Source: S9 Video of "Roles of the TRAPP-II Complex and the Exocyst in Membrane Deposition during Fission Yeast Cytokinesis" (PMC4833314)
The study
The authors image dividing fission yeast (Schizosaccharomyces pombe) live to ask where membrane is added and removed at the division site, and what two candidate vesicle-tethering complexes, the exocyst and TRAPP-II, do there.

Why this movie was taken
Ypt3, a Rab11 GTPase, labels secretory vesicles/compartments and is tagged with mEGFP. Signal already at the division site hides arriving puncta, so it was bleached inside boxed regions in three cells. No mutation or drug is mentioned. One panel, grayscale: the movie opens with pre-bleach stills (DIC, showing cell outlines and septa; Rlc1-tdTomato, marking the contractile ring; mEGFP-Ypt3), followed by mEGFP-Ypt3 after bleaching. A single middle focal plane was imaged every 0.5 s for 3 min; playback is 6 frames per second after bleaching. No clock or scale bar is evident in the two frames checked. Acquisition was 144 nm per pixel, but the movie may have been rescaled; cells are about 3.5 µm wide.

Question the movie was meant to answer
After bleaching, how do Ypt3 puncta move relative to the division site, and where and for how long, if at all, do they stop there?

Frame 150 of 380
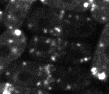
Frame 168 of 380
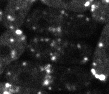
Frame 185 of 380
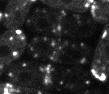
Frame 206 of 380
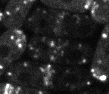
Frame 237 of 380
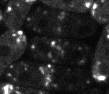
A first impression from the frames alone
Ypt3 mass moves from the outer rim to roughly where the ring was imaged in the bottom cell, but mostly collects off-centre in the top cell. Early on, the bottom cell's returning label is held in one cluster near one cell side. That cluster disperses at about frames 130-141, and from about frame 266 the brightest material sits near mid-plane, overlapping where Rlc1 marked the ring. In the top cell, whose ring looked similarly constricted, late bright puncta sit toward the lower rim and the middle stays dimmer. Docked carriers may therefore be handed from a rim site to the leading edge in one cell but not the other, which might reflect a stage difference or different tethers acting at rim and furrow. The ring was imaged only once, before the series, so co-location is inferred.

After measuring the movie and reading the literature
Rab11 spot disperses; transfer to centre not shown
In one dividing yeast cell a bright spot of the vesicle marker Ypt3 sits near the cell edge for about a minute and then breaks up, but most of the label that later fills the middle of the division plane cannot be traced to it, and only one of six cells measured ended with its label clearly concentrated where the ring was.

The decisive tests, imaging ring and Ypt3 together in three dimensions and in tether mutants, cannot be run on this movie. Mechanism is therefore untested.

A dividing fission yeast cell must bring vesicles to its whole division plane. The first reader saw Ypt3 label near one side of the bottom cell, later concentrated where the ring had been, and suggested docked carriers are handed from rim to furrow in one cell and not its neighbour.

Both ends of that story are there; the link is not. A bright cluster sits at the bleach-box edge from the first post-bleach frame and by about 30 s overlaps the ring's recorded edge. Near frame 137, after about 58 s, it breaks up in about 2 s. Label appears just inward and a small piece seems to leave, but another punctum arrives at the same moment, and this inward gain is no larger than at many random times (P = 0.46).

The mid-plane mass forms later. A separate compartment comes in from the left near frames 165-170. From frames 200-239 to 300-340 the ring zone gains 6,367 units; about 58% has no visible source in the plane. In the steepest stretch, frames 232-288, up to 42% could come from the upper rim and left side, so a local contribution is not excluded.

The contrast between cells is one against one. The bottom cell ends with 0.54 of its signal in a zone covering 0.37 of the plane; the top ends at 0.41 in 0.43. The top cell's bright spot nevertheless lies 2-3 pixels from the ring edge after moving inward, and its middle was dimmer before bleaching. Across six cells in three movies, only this bottom cell is clearly enriched. In S8 two of two cells show hot spots shifting between flank and ring edge without a steady trend.

One result leans the other way: 10 of 17 break-ups in those six cells gain signal inward, against 6.3 expected (p = 0.049, post hoc). It leaves short-range inward spread possible.

The paper already reports rim puncta dwelling about 27 s, up to about 55 s, then spreading, and delivery across the plane with slight centre bias, citing this movie. Its Fig 2J also plots stronger membrane-protein recovery at the leading edge than the rim. Fig S5D, probably relevant, could not be opened. I judge this ordinary arrival and dispersal of individual compartments (about 75%); the possible inward fragment is one event and unproven.

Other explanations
1. Rim-to-furrow hand-off of docked carriers as a meaningful source of the mid-plane mass (about 12%). For: inward gain and a visible fragment at the bottom-cell break-up; marginal excess of inward gains, 10 of 17; up to 28-42% of the late gain could be in-plane. Against: the headline event is ordinary against random times (P = 0.46); build-up is over 45 s later; rim loss is too small; clipping affects the late mass more than the f200-230 rim (0-2 clipped pixels versus 10-17), so the in-plane share is if anything overestimated. Fig 2K shows a bleached membrane patch not moving sideways.
2. Stage or tether difference between the two cells (about 5% as main cause). Untestable: 2 cells, one ring image, no mutants; rings similar (10 and 12 px). The cell difference in late ring-zone enrichment is real but is n = 1 versus 1.
3. Focus or axial motion. Single plane; likely contributes to the late gain. At f137 other puncta stay sharp.
4. Bleaching or display artefact. Right daughters kept less label than left at f19 (top 23.4 versus 35.9, bottom 19.2 versus 42.5), so supply is seen mostly from the left. It does not create the break-up.

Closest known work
Nearest: PMC4833314 (source, opened). Same experiment; reports long rim dwell then spreading, and plane-wide delivery with slight centre bias. Left as new: only the inward fragment at one break-up, unproven.
PMC12574955 (opened in part): wild-type Trs120 puncta dock with a bias to the leading edge near the ring, changed in rng10 and ync13 mutants; different marker, no transfer.
PMC12578440 (opened in part): without septins Ypt3 and Syb1 accumulate in the centre and fall at the rim; mutant steady state, not movement within a cell.
PMC12132233 and PMC11257574: preprint versions, seen in search only, not opened.

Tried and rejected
Conservation test: total constant at f128-155, but a simultaneous arrival and clipping mean it cannot prove transfer. Fragment tracking failed (locked at y 73); path read by eye. Recovery restoring the pre-bleach pattern: correlations 0.33-0.65 (top), 0.18-0.48 (bottom), weak and clipped. Break-up test over 6 cells: 10 of 17 versus 6.3 expected, p = 0.049; threshold chosen after seeing the events, some events share times, so weak evidence; Ypt3 bleached 6 of 10 (4.1 expected), Ypt3 unbleached 2 of 4 (0.9), Syb1 2 of 3 (1.3). 'Top cell never fills its ring zone' rejected: it reached 0.45 at 80-100 s. No match of a cell to Fig 8D or 8E by eye. Searches gave no report of rim-to-furrow transfer.

